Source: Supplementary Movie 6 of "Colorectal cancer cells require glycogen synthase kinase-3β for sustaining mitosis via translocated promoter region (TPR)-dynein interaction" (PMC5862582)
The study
The authors block the kinase GSK3β in human colorectal cancer cell lines, with small-molecule inhibitors or siRNA, and examine cell division and two proteins, TPR and the motor protein dynein. TPR is a nucleoporin that normally sits at the nuclear pore basket; earlier work by the group reported it at the spindle apparatus and centrosomes in mitosis.

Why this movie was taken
It is the AR-A014418 condition in a set of four (mock, two different GSK3β inhibitors, GSK3β siRNA). Living SW480 cells stably expressing GFP-TPR (green) were treated with 25 µM AR-A014418, a GSK3β inhibitor. Green is the only marker; single panel, laser-scanning confocal, 60x objective. The legend gives "time interval, 16 hr; display rate, 1 frame/3 min", probably about 16 h filmed at one frame every 3 min. The methods say images were acquired 24 and 48 h after treatment; which applies here is not stated. No clock or scale bar is evident in the frames supplied.

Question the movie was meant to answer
How do GFP-TPR signal and the cells carrying it behave over time while GSK3β is inhibited?

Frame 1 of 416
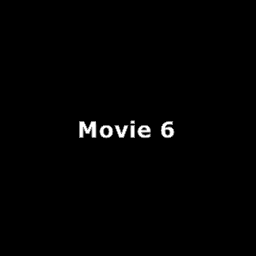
The system is a population of SW480 colorectal cancer cells carrying GFP-tagged TPR, a large coiled-coil protein of the nuclear pore basket. In interphase, TPR lines the nucleoplasmic face of the pores, where it helps organise mRNA export and the chromatin around them, so GFP-TPR should outline each nucleus. When a cell enters mitosis the pores come apart and TPR is released; this group's earlier work placed some of it at the spindle and centrosomes, and other studies link it to checkpoint proteins such as Mad1 and Mad2. After division it returns to the re-forming nuclear envelopes. Dynein, the minus-end-directed microtubule motor, helps focus spindle poles and position the spindle, but it is unlabelled here.

GSK3β phosphorylates many microtubule regulators, and also restrains β-catenin, although SW480 cells carry mutant APC and already have high β-catenin. With AR-A014418 blocking the kinase, the movie asks whether GFP-TPR keeps its normal locations and whether its cells divide, stall or die. Misplaced TPR, abnormal nuclei or prolonged mitosis would suggest a disturbed division, though a single inhibitor could also act off target.

The cells' state is still unknown: this frame is only the title card, with no GFP-TPR signal to read and no baseline yet.

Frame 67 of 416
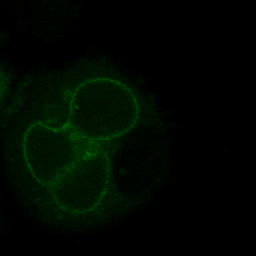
The cell in view is in interphase, with GFP-TPR assembled at the nuclear envelope: three large compartments, each with a thin rim and a dim interior, as expected if the pore baskets are intact. So at this point, blocking GSK3β has not stripped TPR from the pores.

The abnormality is in the nuclei. The three are packed together, one is deeply indented, and a single cytoplasmic haze seems to surround them, so this is probably one multinucleated cell or one multilobed nucleus cut in section. Failed cytokinesis or a multipolar division could produce this, but neither was seen, and without a membrane marker tightly packed neighbours remain possible.

Extra GFP-TPR lies between the nuclei, as diffuse signal with a brighter patch. This could be a cytoplasmic pool near the centrosomes, or envelope sliced obliquely. The dark, rimless area beside them may be a vacuole or an unlabelled cell. With only the title card before, no change can be judged; this is the baseline.

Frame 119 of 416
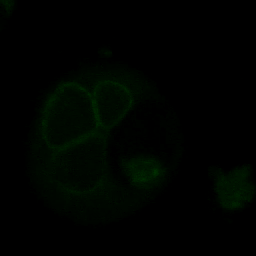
The cell stays in interphase for these roughly 2.6 h: GFP-TPR keeps outlining closed nuclear compartments, with no envelope breakdown or division. One haze of cytoplasm still encloses them all, favouring a single multinucleated or multilobed cell. The deeply indented nucleus rounds out and presses flat against its neighbours, while the round one gives way to a smaller profile after briefly appearing as two stacked lobes. That is more likely a lobed nucleus or another nucleus passing through the focal plane than nuclear fission. Rims and cytoplasm dim together, so bleaching or focal drift is likelier than selective TPR loss. The patch between the nuclei also fades.

Thin cytoplasm borders the far side of the dark space, so it now looks more like a large vacuole. A compact GFP-TPR-positive body gradually appears within its outline; it could be an engulfed cell or fragment, or something lying above or below. The ragged body outside lacks a nuclear rim and is probably a dying cell or its remains.

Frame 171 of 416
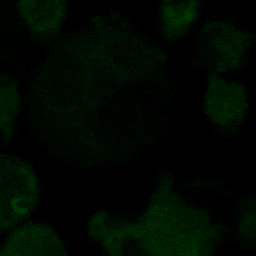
The large cell stays in interphase for another 2.6 h or so, and its nuclear GFP-TPR becomes hard to detect. The rims fade gradually, from sharp to faint traces between dim nuclei, with no rounding up, spindle signal or division, so this does not look like mitotic release of TPR. The ragged body nearby stays about as bright, which weakens uniform bleaching as the explanation. A focal shift fits better, since the lower nucleus and the body in the vacuole also fade and only partly return, but real loss of GFP-TPR from this cell cannot be excluded.

Other cells and fragments come into view around it, partly because the field drifts. Most carry diffuse GFP-TPR without a clear nuclear rim, and several have ragged outlines, so they are probably dying or detached. Rounded ones could be mitotic, but none visibly divides. One neighbour concentrates TPR in a small crescent, perhaps a collapsed nuclear envelope or engulfed debris. Small blebs along the large cell's edge could be early stress or adhering fragments.

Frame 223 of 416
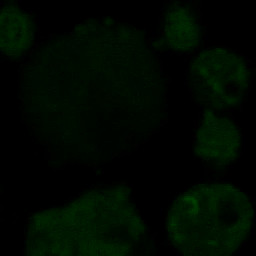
The large cell stays undivided and its nuclei slowly become unreadable. The outlines of two nuclei first return and can be followed on and off for about 1.5 h, then only faint darker ovals are left in a rounder, dim disc, so its pores had not simply dissolved. The dark vacuole stays beside them throughout, although it too becomes faint. The cytoplasm holds its brightness while the rims weaken and neighbours keep sharp internal GFP-TPR, so bleaching alone is unlikely. The cell may be rounding up and moving its nuclei out of the optical section; release of TPR from the envelope remains possible. Small bleb-like bodies still stud its edge.

The crescent-bearing cell appears to travel below the large one to its far side, turning as it goes, as a loosely attached cell would. Its crescent and vacuole persist for hours, which suits a collapsed envelope or engulfed material better than a passing mitotic structure.

Another neighbour comes to look round, with patchy GFP-TPR, a vacuole and a lasting bright strip. That could be folded envelope or squeezed cytoplasm; a spindle cannot be excluded, but no division follows. The ragged mass extends a round bleb, then leaves view; the later mass may be another. Together this suggests detachment and degeneration more than cycling.

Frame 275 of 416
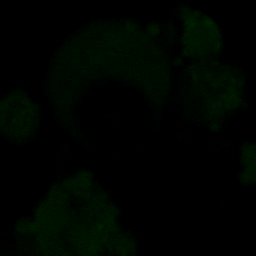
The large cell remains undivided and its vacuole becomes its dominant feature. Over about 2.6 h its disc narrows by roughly 15%. The vacuole, already faintly present at the start, sharpens into a round space more than half as wide as the cell. For about an hour weak GFP-TPR, near half the level of the cytoplasm, fills this space as a rounded profile. That filling then disappears within two frames, leaving a dark hole with the cytoplasm as a crescent around it. Swelling would not empty a space in 6 minutes, so a change of optical section is more likely: the weak profile could be an enclosed body, or cytoplasm lying above or below the vacuole. No nuclear rim or spindle pattern returns.

The crescent-bearing cell leaves view within half an hour, consistent with weak attachment. The patchy neighbour loses its strip and vacuole and becomes ragged; another pushes out a round lobe, more like a bleb than a daughter, then drifts away. The small cell beside the large one keeps a faint internal ring, possibly residual nuclear envelope.

Neighbours now dim too, some of it in abrupt shared steps, so detection or focus accounts for part of the fading. The blebbing and vacuolation suggest stressed or dying cells, but cannot by themselves be attributed to GSK3β inhibition.

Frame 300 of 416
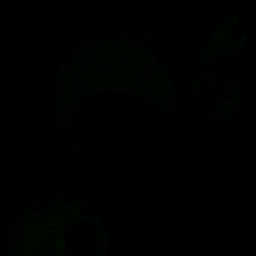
The large cell stays in the same state for about 1.25 h: diffuse GFP-TPR forms a crescent around the dark space, with no nuclear rim, spindle pattern or division. A faint body becomes visible inside that space within the first 10 minutes or so and stays there for about an hour, separated from the crescent by a dark gap, until the final fade hides it. This fits a vacuole with an enclosed body, though something lying in another plane could look similar.

Its neighbours continue to look degenerate. The ragged cell below shows a rounded, GFP-TPR-poor hollow that persists while lobes at its edge change. It could be a vacuole; a nucleus is less likely because no TPR rim surrounds it. The upper neighbour narrows into a lobed, irregular strip, suggesting shrinkage or turning. The small cell's internal ring is clear once more before the cell leaves view, so some envelope-bound TPR probably remained.

All the cells dim partway through, recover, then fade abruptly together in a single step near the end. This points to focus or detection rather than synchronized protein loss.

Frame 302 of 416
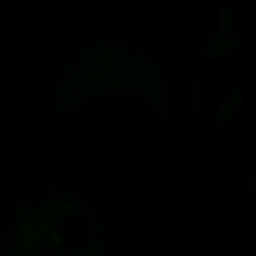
The cells hold the same state over these two frames (about 6 min): the large cell's diffuse GFP-TPR still forms a crescent around the dark space, with no nuclear rim, spindle pattern or division. The faint body inside that space is barely detectable now, but the signal is so weak that its loss cannot be inferred.

The ragged cell below keeps its rounded hollow and a small brighter patch of TPR beside it, so the hollow is a stable compartment, still more like a vacuole than a nucleus. The upper neighbour shifts from a branched strip to a narrow projection above a broader lobe, probably a loosely attached, degenerating cell turning or changing shape. The neighbour below it stays patchy, with a TPR-poor interior.

All the cells remain dim together after the abrupt fade, which still favours focus or detection over simultaneous loss of TPR.

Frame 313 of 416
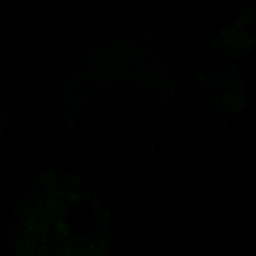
The large cell holds its vacuolated state for another half hour or so. Its diffuse GFP-TPR still forms a crescent around the dark space, with no rim around any of its own nuclei, spindle pattern or division. The faint body inside that space becomes detectable again, so its near-disappearance in my last note was not a real loss. For about 15 minutes a thin curved line of GFP-TPR marks its upper edge, set off from the crescent by a dark gap, with patchy signal beneath. A bounded body enclosed in the vacuole, perhaps an engulfed cell, would look like this; part of a cell in another plane remains possible.

The ragged cell below keeps its hollow, its adjoining TPR-rich patch and its edge lobes as it shifts together with the large cell, which is field drift rather than migration. The two neighbours on the other side are less stable: the upper one goes from a strip to a lobe with a brief hollow, then a broader mass, while the lower one's TPR-poor interior becomes less distinct. Turning or continued degeneration of loosely attached cells would explain this. All signal remains weak, so fine TPR structures could be missed.

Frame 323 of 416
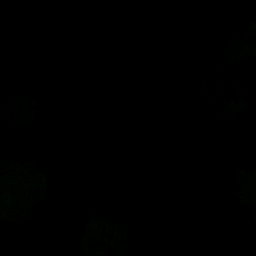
The large cell's remaining GFP-TPR falls below detection in a single 3-minute step at the start of this half hour, and every cell dims at the same moment. That is far too fast and too widely shared for protein loss or death, so a change in detection or focus explains it; this cell was the faintest and is simply lost first. For a few frames scattered specks still mark its crescent, then almost none remain. Whether it changes during this gap cannot be seen.

The neighbours do move. The ragged cell stays recognisable by the lobes on its edge, shifts downward and leaves view within about 25 minutes. A smaller, rounder cell with diffuse GFP-TPR enters from the near side and travels to a place below the large cell, so it is a different cell rather than the ragged one shrunken. A larger rounded cell follows it in at the same edge. Such quick, independent travel suits loosely attached cells. The two far-side neighbours stay in roughly the same places, so the field itself has not been exchanged, and the lower one keeps a TPR-rich patch beside a poor interior.

No nuclear rim, spindle pattern or division is seen, though the signal is too weak to exclude them.

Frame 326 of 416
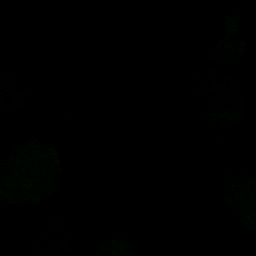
The large cell is probably still in place: by the end of these 9 minutes or so, faint GFP-TPR specks are scattered again across roughly its former area, some in curved lines. The cell sits at the detection limit, through low GFP-TPR, focus or both. The specks are too sparse to identify a rim, and survival or rupture cannot be decided.

The cells around it move in different directions, so more than field drift is involved. A large, rounded cell with diffuse GFP-TPR slides inward from the side while the cell below it shifts away and a faint body appears between them. That suits loosely attached, rounded cells.

The upper far-side neighbour shows a small hollow beneath a separate lobe, probably a vacuole and bleb in a degenerating or turning cell. The one below it keeps its TPR-rich patch, now a broader band. No spindle pattern or division is evident.

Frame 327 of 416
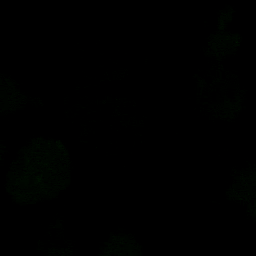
The rounded cell slides further inward over these 3 minutes, by about a sixth of its width, bringing almost its whole outline into view. Its GFP-TPR stays diffuse, with no nuclear rim, and a small brighter patch inside moves along with it, so the cell translates as a unit without obvious tumbling. That is quick for a crawling carcinoma cell, and the lobed far-side neighbour shifts about as far in the opposite direction, so the two approach each other. Passive movement of poorly attached cells is therefore more likely than active migration, and field drift cannot explain it alone. The patch could be a TPR cluster or part of a nucleus, but the signal is too weak to tell.

The large cell's sparse specks persist in its former area, supporting the view that something remains there at the detection limit. The lobed neighbour keeps its lobe, but its small hollow is no longer clear, which at this brightness cannot be read as a lost vacuole. No spindle pattern or division appears.

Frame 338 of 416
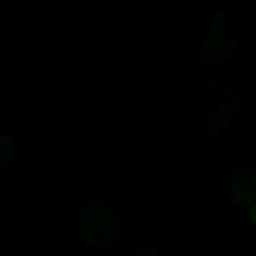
The large cell is still there: its GFP-TPR returns midway as a faint, broad disc, then sinks back to scattered specks as the neighbours dim with it. Its interior no longer looks like the crescent seen before the signal dropped. A curved line of GFP-TPR now crosses the cell and caps a rounded profile in its lower part, about where the dark space had been, while a darker area lies above it toward the far side. Either the optical section has moved, or the body in the vacuole now fills it. The line could be the border of that body or of a nucleus. No closed rim can be followed, and whether the cell is alive is undecided.

The rounded cell reverses course and slides almost out of view, mostly within the first 20 minutes, with GFP-TPR still diffuse. This back-and-forth supports passive movement of a poorly attached cell over directed migration.

Below it, a faint ring of GFP-TPR around a poor interior emerges and persists, with a weak central spot at the end. The band looks thick and granular, so a vacuolated cell seems likelier than a pore-lined nucleus, but both remain possible. The diffuse cell beside it moves further into view, while the far-side neighbours keep their lobed shapes. No spindle pattern or division is visible.

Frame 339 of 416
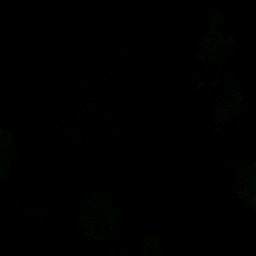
The cells show no change of state over these 3 minutes. Most of the change is small displacement: those below the large cell shift the same way together, which looks like field drift. The lobed far-side neighbour and the diffuse cell at the opposite edge move in different sideways directions, so some cells are also being shifted individually, as expected if poorly attached. The cell on the far side below the lobed pair slides slightly out of view, and its brighter extension can no longer be seen, so that is not a loss of TPR.

The large cell persists as sparse GFP-TPR specks over its former area, some in curved lines, too broken to call a nuclear rim. The ringed cell keeps its poor interior, with the weak spot I noted now a broader patch toward one side. That suits a vacuolated cell with displaced cytoplasm slightly better than a nucleus. Its diffuse neighbour contains small TPR-poor hollows, probably vacuoles. No spindle pattern or division is visible.

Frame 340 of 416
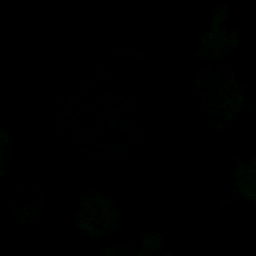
The cells again show no clear change of state over these 3 minutes; they are mainly being displaced. Those below the large cell all shift slightly upward, as field drift would produce, but the cell at the near-side edge and the ringed cell also slide outward, the latter by roughly a sixth of its width, while the lobed neighbour on the far side moves slightly the opposite way. Drift alone would carry them together, so some passive movement of poorly attached cells probably adds to it.

The ringed cell carries its thin border, poor interior and off-centre patch with it. The patch has therefore lasted from my last note, and still suits cytoplasm pushed aside by a vacuole better than a pore-lined nucleus. Its diffuse neighbour keeps a TPR-poor interior, though the separate hollows are less distinct at this brightness.

The large cell remains as sparse GFP-TPR specks over its former area, with its viability still undecided. No nuclear rim, spindle pattern or division is evident.

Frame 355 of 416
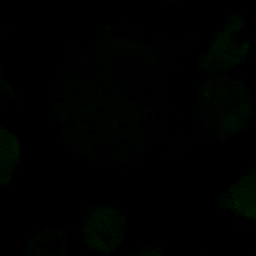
The large cell shows its vacuolated interior more clearly, as its faint GFP-TPR again fills a broad disc. A dark hollow lies in the upper part on the far side, closed by a thin arc. This is not the dark space that the crescent once surrounded: that one lay lower, where a rounded GFP-TPR-containing profile now sits. The cell may hold more than one vacuole, seen at a different level than before. All the cells brighten together, so this is not TPR recovery, and no closed nuclear rim returns; viability remains undecided.

The cells below move unequally over these 45 minutes or so: the ringed cell slides about a cell width away while its diffuse neighbour moves much less, which supports individual passive displacement of poorly attached cells. The neighbour shows a TPR-rich ring around a hollow for several frames, then a smaller off-centre hollow. A vacuole crossing the optical section would fit, although a nucleus cannot be excluded.

The lobed far-side cell becomes a slanted, notched body, and the edge cell below ends with a faint bleb-like projection, consistent with turning or continued degeneration. The other far-side neighbour carries a compact TPR spot for most of this time. No spindle pattern or division appears.

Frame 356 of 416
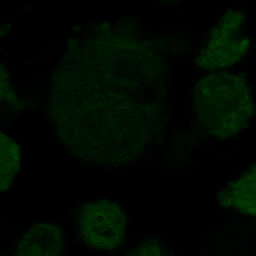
The cells do not change state in these 3 minutes; their GFP-TPR is simply detected much better. Every cell brightens at once with almost the same outline, and the background rises too, so a detection change explains it and much of the earlier dimness was not TPR loss.

The large cell is confirmed as a persistent, broad disc of diffuse GFP-TPR with small bleb-like bodies along its upper edge. Its dark region resolves into at least two hollows separated by a faint band, probably a cluster of vacuoles or one crossed by cytoplasm. Below them, curved lines of GFP-TPR outline the upper side of a rounded profile that fills the lower part of the cell. They could be a nuclear envelope or the borders of an engulfed cell; the outline does not close clearly, so a pore-lined rim is not established.

The diffuse cell below holds several small, sharp hollows, favouring vacuoles over one nucleus. The lower far-side neighbour keeps a compact TPR spot and coarse patches around a poorer interior; a centrosome, aggregate or debris could produce the spot. No spindle pattern or division appears.

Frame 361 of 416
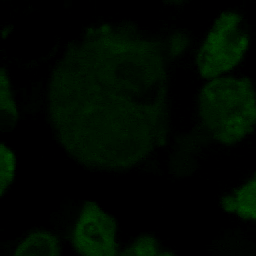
The large cell stays vacuolated and undivided over these 15 minutes. Its GFP-TPR remains diffuse around the same clustered hollows, and the curved lines above the rounded lower profile persist, so they mark a real boundary inside the cell. They still do not close into a sharp rim, so a nucleus and an engulfed cell remain possible.

The diffuse cell below changes most, and quickly: within the first 3 minutes its round outline becomes pear-shaped with a blunt projection, and its separate hollows give way to one curved hollow around a TPR-containing island. That arrangement then lasts, becoming nearly ring-like. Such a sudden joint change suggests the cell turned or was cut at another level, so my "several small hollows" may have been sections of one folded vacuole, perhaps enclosing cytoplasm or engulfed material. A nucleus is less likely without a bright rim.

The lower far-side neighbour's compact TPR spot weakens somewhat as the cell shifts but remains detectable, beside coarse patches that persist on the opposite side. A faint body emerges beside the large cell, either a bleb or a loose cell. No spindle pattern or division appears.

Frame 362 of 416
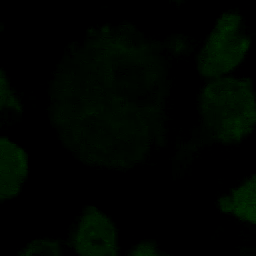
The cells show no clear change of state over these 3 minutes, but the poorly attached ones are displaced again. The rounded cell at the near-side edge slides inward, roughly doubling its visible width, and carries a slightly brighter margin with it; its GFP-TPR is otherwise diffuse, with no nuclear rim. The pear-shaped cell below the large one shifts away from it, partly out of view, while the large cell and its far-side neighbours stay almost in place. Field drift would move them all together, so individual passive movement is more likely, and so quick a slide does not suggest crawling.

All the cells dim at once with their outlines kept, again a detection or focus change rather than TPR loss. The pear-shaped cell's curved hollow and island are reduced to a small hollow, which a slight change in section could also produce, so its vacuole has not necessarily collapsed. The large cell keeps its faint disc, clustered hollows and the rounded profile below them. No spindle pattern or division appears.

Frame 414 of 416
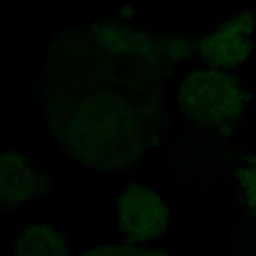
The large cell remains undivided over these 2.6 h or so, but the rounded profile in its lower part stands out ever more clearly as a separate body, about 60% as wide as the cell. Its GFP-TPR rises from slightly above that of the cytoplasm around its upper edge to nearly twice as bright, partly because a narrow TPR-poor gap opens along its upper and far sides. A gap of this kind suits an engulfed cell in a vacuole better than a nucleus, whose envelope should carry the TPR, but a swollen nucleus with TPR spread through it or an overlapping cell cannot be excluded. The cytoplasm above keeps a hollow beneath a TPR-rich cap, so vacuolation persists.

The lower far-side neighbour becomes rounder, with small bleb-like bodies at its edge. Its compact TPR spot weakens briefly early on, then persists on the same side for about two hours. Mitotic rounding with centrosomal TPR is possible, but no convincing second pole, spindle or division appears, so a stressed cell with an aggregate fits as well.

The pear-shaped cell rounds up and slides sideways beneath the large cell, its hollow briefly ring-like, then small again. My doubt about vacuole collapse was justified: turning or changing section explains this better. The final shared brightening comes in one step and is not TPR recovery.

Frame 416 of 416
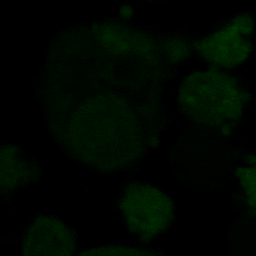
The large cell ends the movie in the same state, undivided and vacuolated. Over these last 6 minutes or so its hollow and TPR-rich cap persist. The rounded body in its lower part keeps diffuse, slightly mottled GFP-TPR with a clear edge and a narrow gap around its upper side, but no TPR-rich rim, so an engulfed cell seems likelier than a nucleus without being proven.

The cells below are displaced again. One slides outward and another inward, while the formerly pear-shaped cell shifts as its tail swings round and its hollow fades, suggesting a slight turn. The large cell and far-side neighbours stay put, supporting poor attachment over field drift. The lower far-side cell keeps its compact TPR spot, with no convincing second pole or spindle; the upper one's lobe looks rounder, like a bleb.

Overall, a multinucleate or multilobed cell that already held a vacuole loses its visible nuclear TPR rims to diffuse signal, while its vacuole and inner body become prominent and its neighbours bleb and drift, with no visible division. Abrupt shared brightness steps and changes of section limit any claim of TPR loss, and linking this to GSK3β needs comparison with the mock cells.

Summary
TPR is a nuclear-basket protein, so GFP-TPR should ring interphase nuclei and leave the pores at mitosis. The title card fills frames 1 to 66; live imaging covers 350 frames, about 17.5 h at 3 min per frame, close to the legend's 16 h. Times below start at frame 67.

At the start, GFP-TPR outlined three packed nuclear compartments in one probably multinucleated or multilobed cell, which already held a large vacuole. The rims stayed clear to about 3 h. Over the next 2 h their contrast fell about threefold while the cytoplasm stayed equally bright. Two nuclear outlines returned on and off until about 6.7 h (frame 200), then faded into diffuse signal by 8 h. By 10 h (frame 267) the cell was a crescent of GFP-TPR around its vacuole, in which a faint body was soon visible. The cell dropped below detection at 12.4 h (frame 314) in one step shared by all cells, and was again visible by about 13.3 h (frame 333). It ended with a hollow, a TPR-rich cap and a distinct rounded inner body.

Neighbours were mostly round, lobed or blebbing, with diffuse TPR, and several were displaced like poorly attached cells. I saw no division. Blebbing suggests stress or degeneration, but death was not established.

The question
The movie answers this partly. Under AR-A014418, GFP-TPR first marked nuclear envelopes (frames 67 to about 130), then became mostly diffuse in the large cell (after about 200), without a visible return to clear rims by frame 416. No cell showed a recognisable spindle or completed a division, while vacuoles, blebs and irregular outlines were common.

The mock movie shows what such imaging can detect: one cell loses its rim at about frame 104, shows a chromosome-shaped dark bar in diffuse GFP-TPR, and has two ringed daughter nuclei by about frame 158, some 2.7 h later. The SB-216763 and siRNA movies, as sampled, instead show several packed or lobed nuclear compartments and no division; the SB-216763 cell also passes from rims to diffuse signal. Shared nuclear abnormality across three treatments makes an AR-specific off-target effect less likely. In other cells, GSK3 supports chromosome alignment and a strong mitotic checkpoint (PMC6155330), so earlier faulty divisions could have produced these nuclei. But each movie follows essentially one main cell, and its abnormality predates the filming.

Loss of TPR is not shown. Abrupt brightness steps shared by all cells (297 to 298, 313 to 314, 355 to 356, 361 to 362, 406 to 407) are detection or focus changes, and the rims may have left the optical section. Toxicity and phototoxicity also remain possible.

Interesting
First, the large cell may contain another cell. Its dark space (frames 268 to 297) and its final inner body (365 to 416) have almost the same diameter and place, a bounded faint body sits in the space at 307 to 312, and a dark gap later surrounds the inner body. Entosis, where one cell lies in a vacuole inside another, looks similar and can also impair the host's cytokinesis (PMC7563411), an alternative route to several nuclei. Confidence is moderate for an enclosed body, low for its identity, and the signal gap at 314 to about 326 hides the transition. Three-dimensional imaging with membrane, DNA and lysosome markers would test this.

Second, the lower far-side neighbour kept one compact GFP-TPR spot from about frame 344 to 416, some 3.6 h with one brief weakening. It might be TPR at a centrosome in a stalled cell, or an aggregate. Its persistence is fairly certain, its identity is not. Pericentrin, tubulin and phospho-histone H3 staining would separate these, and dynein labelling would show whether the motor, which other work links to TPR (PMC3258255), is there.

Third, several rounded cells moved back and forth independently, suggesting weakened adhesion. Confidence is moderate for passive movement and low for drug causation. Matched mock cells in a wider field, focal-adhesion markers, a wash-off assay and viability dyes would distinguish adhesion loss from dying or handling effects.

